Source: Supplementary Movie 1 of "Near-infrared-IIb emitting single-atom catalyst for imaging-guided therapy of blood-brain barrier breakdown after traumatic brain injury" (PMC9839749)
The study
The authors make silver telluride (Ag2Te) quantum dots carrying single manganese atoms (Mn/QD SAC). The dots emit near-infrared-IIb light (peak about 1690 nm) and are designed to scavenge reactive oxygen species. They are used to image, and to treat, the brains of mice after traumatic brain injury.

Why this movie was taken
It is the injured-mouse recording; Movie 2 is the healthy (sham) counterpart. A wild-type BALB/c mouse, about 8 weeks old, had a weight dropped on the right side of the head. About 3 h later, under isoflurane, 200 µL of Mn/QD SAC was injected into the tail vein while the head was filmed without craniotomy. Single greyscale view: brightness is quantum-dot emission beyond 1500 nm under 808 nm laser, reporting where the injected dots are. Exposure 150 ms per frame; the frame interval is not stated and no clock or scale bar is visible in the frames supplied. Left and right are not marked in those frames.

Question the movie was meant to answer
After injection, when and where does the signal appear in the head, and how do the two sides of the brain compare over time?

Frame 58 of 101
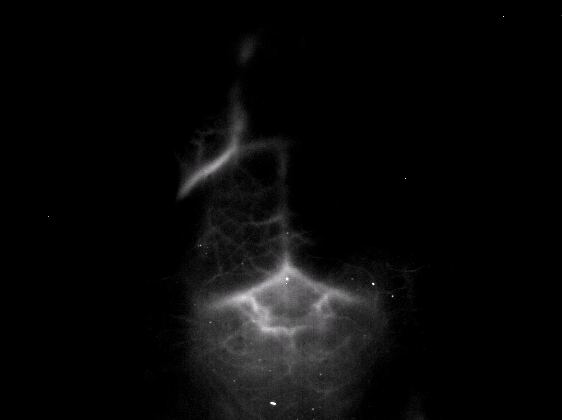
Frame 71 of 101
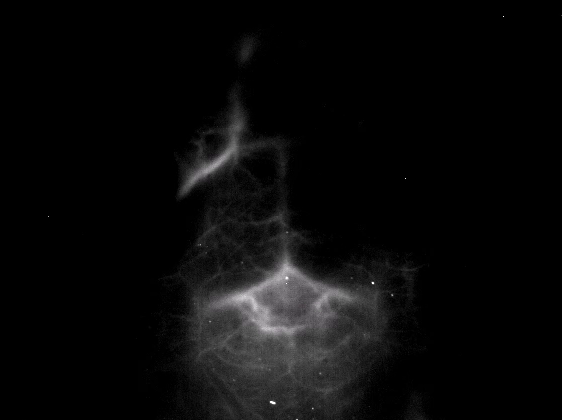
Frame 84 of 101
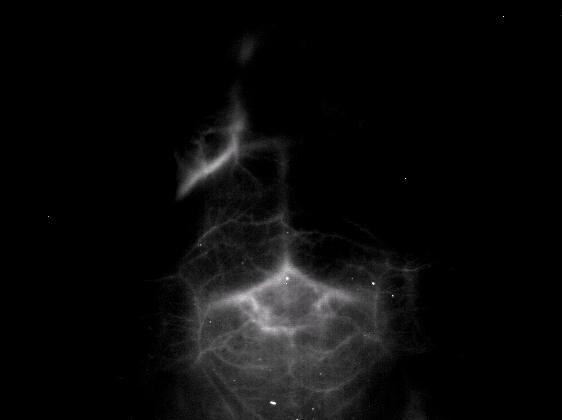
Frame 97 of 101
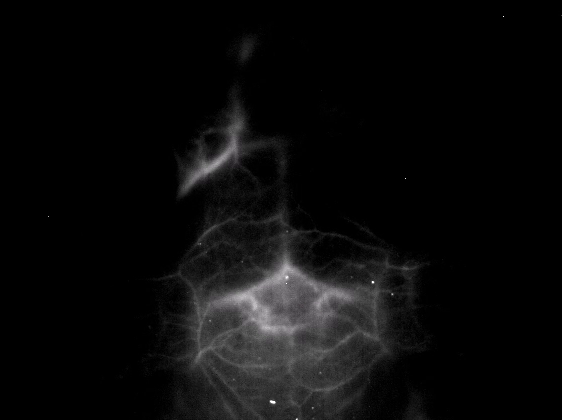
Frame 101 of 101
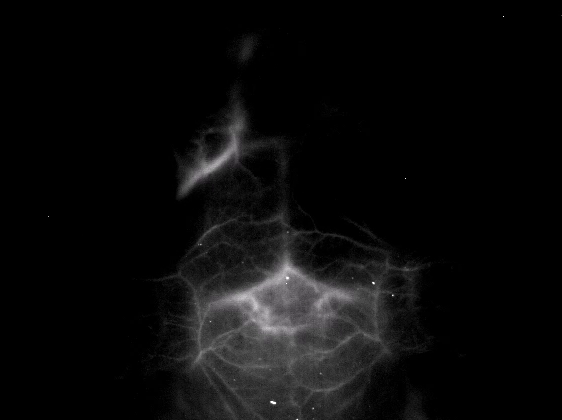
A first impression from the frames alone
Superficial vessels emerge on both sides long after the blood is evenly labelled, suggesting late opening or dilation rather than late label arrival. Seen: the brain's sinuses are near plateau from about frame 32, yet a network of thin vessels becomes visible only from about frames 64-76 and keeps strengthening to the end, on both sides and in a similar layout. Established: once label is well mixed, a perfused vessel's brightness depends mainly on the blood volume it holds. Inference: simple late arrival, the notes' usual explanation, fits poorly unless flow was almost stopped at first. Skin vessels may have been constricted and then dilated or been recruited during recording, through isoflurane, 808 nm laser warming (perhaps helped by dot absorption) or an injury response. If so, the imaging itself may change superficial flow. A slow focus shift toward the scalp is the main alternative.

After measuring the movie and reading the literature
Scalp-level vessels probably just fill later than brain
In one injured and one healthy mouse, a net of fine vessels that look like scalp vessels lights up about ten seconds after the brain's vessels, which is best explained by dye reaching slow-flowing skin later rather than by vessels widening.

What could not be tested comes first: no movie or figure gives skin flow, skin temperature, vessel depth or laser-on time. The cause below is therefore inferred from timing and shape in two mice, one injured and one sham.

The first reader is right about what appears. A fine vessel net over the rear head, ear bases and neck emerges late and keeps brightening: the right arc goes from no contrast at frames 52-61 to 9.7 at frames 92-101, and median onset is frame 66.

The inference of vessel opening rested on long elapsed time and evenly labelled blood. Neither holds. Fig. 4c is sampled every 0.2 s and the movie reproduces it frame for frame, so the whole recording lasts about 20 s and the net appears at about 12-15 s. At frame 32, 6 s in, the cortex has just passed its first-pass peak and trough. Skin that lags brain by ten seconds needs only slow flow.

Shape agrees for most vessels. Of 11 informative traces, 8 kept or reduced their width while brightening, and all 11 widened less than calibre alone would need. Three did widen by 15-22%, including the ear trace in both mice, so local dilation or a companion vessel filling beside it remains possible. Thirteen of 15 bright specks kept their size, so a large focus shift is unlikely; two grew where late vessels probably fill around them. Sinus signal fell as the net rose, so display gain is not the cause. At one site, the right ear base of the injured mouse, thin vessels were sharp on the first pass, faded, returned and were later joined by broader signal, as arteries followed by veins would do. The sham shows only faint dashes there early. A fixed-volume delayed bolus fits the curves, but the fit is too flexible to decide, and no clean travelling front was found.

The sham argues strongly against an injury response: the same kind of net appears with median onset at frame 61.

The paper analyses the first 2 s and, in the passages read, does not comment on these vessels, though Fig. 4f and Supplementary Fig. 9a show a similar net. PMC3485229 already reported that dye peaks over mouse cerebrum before extracranial muscle, which recirculation fills more strongly. What is left is a sharper example. Practically, after about 10 s superficial vessels overlie brain signal, so late left-right comparisons need care.

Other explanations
1. Late dilation or recruitment by laser warming or anaesthesia (about 9%). For: 3 of 11 traces widen, including the ear trace in both mice; temperature and flow unmeasured. Against: 8 of 11 do not widen and 11 of 11 widen too little for calibre alone; about 20 s of recording at 100 mW/cm2, though laser-on time before injection is unknown. Recruitment upstream at constant width is untested.
2. Slow focus shift to scalp (about 3%). Against: 13 of 15 bright specks keep their size within 15% (median ratio 1.03); cortical branch 5.49 to 5.41 px, sham sinus width ratio 0.98. For or unclear: 2 of 15 specks appear larger (ratios about 1.5 and 2.4), probably because late vessels fill around them; left trunk, neck and arc traces narrow by 10-13%, which a small focus or background change could also give. A second cortical control (R_ctx) did not fit usefully. That specks lie on the skin is inference.
3. Display rescaling (<1%). Against: sinus and cortex fall while late vessels rise.
4. Injury-specific response (<2%). Against: sham repeats it; right later than left in both (69 v 65 TBI, 64 v 59 sham).
5. Leakage (<2%). Against: sharp branching lines.

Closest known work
PMC3485229 (opened), nearest: ICG bolus in mouse head; first peak over cerebrum precedes that in a large vein and extracranial muscle, muscle's first peak is lower than its recirculation peaks, and timing separates brain from adjacent tissue. Left as new: resolved scalp-like vessels through intact scalp at 0.2 s per frame, and their constant width during filling; a detail, not a principle.
PMC6807361 (opened): quantum dots through intact mouse scalp, weak arterial then strong venous phase; late scalp network not in the passages read.
PMC12021043 (opened): NIR-II imaging through scalp in other brain-disease models; not described in the passages read.
PMC9839749 (source, opened): 0-2 s brain signal only.
PMC9108481 (listing only): 670 nm light, 5-10 min at 50 mW/cm2, dilates limb vessels; longer and another wavelength.

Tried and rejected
Focus shift: 13 of 15 specks constant. Calibre change as sole cause: 11 of 11 traces widen too little, though 3 of 11 widen. Injury response: sham. Gain: sinus trend. Travelling front: not clean. Transit fit: adequate, not discriminating. First-pass arteries in sham: only faint dashes. Sham left-side trace: brightened only 1.1 fold, uninformative for width. Breathing-based clock replaced by match to Fig. 4c. Early-frame registration is approximate, so same-pixel first-pass contrast is not relied on.

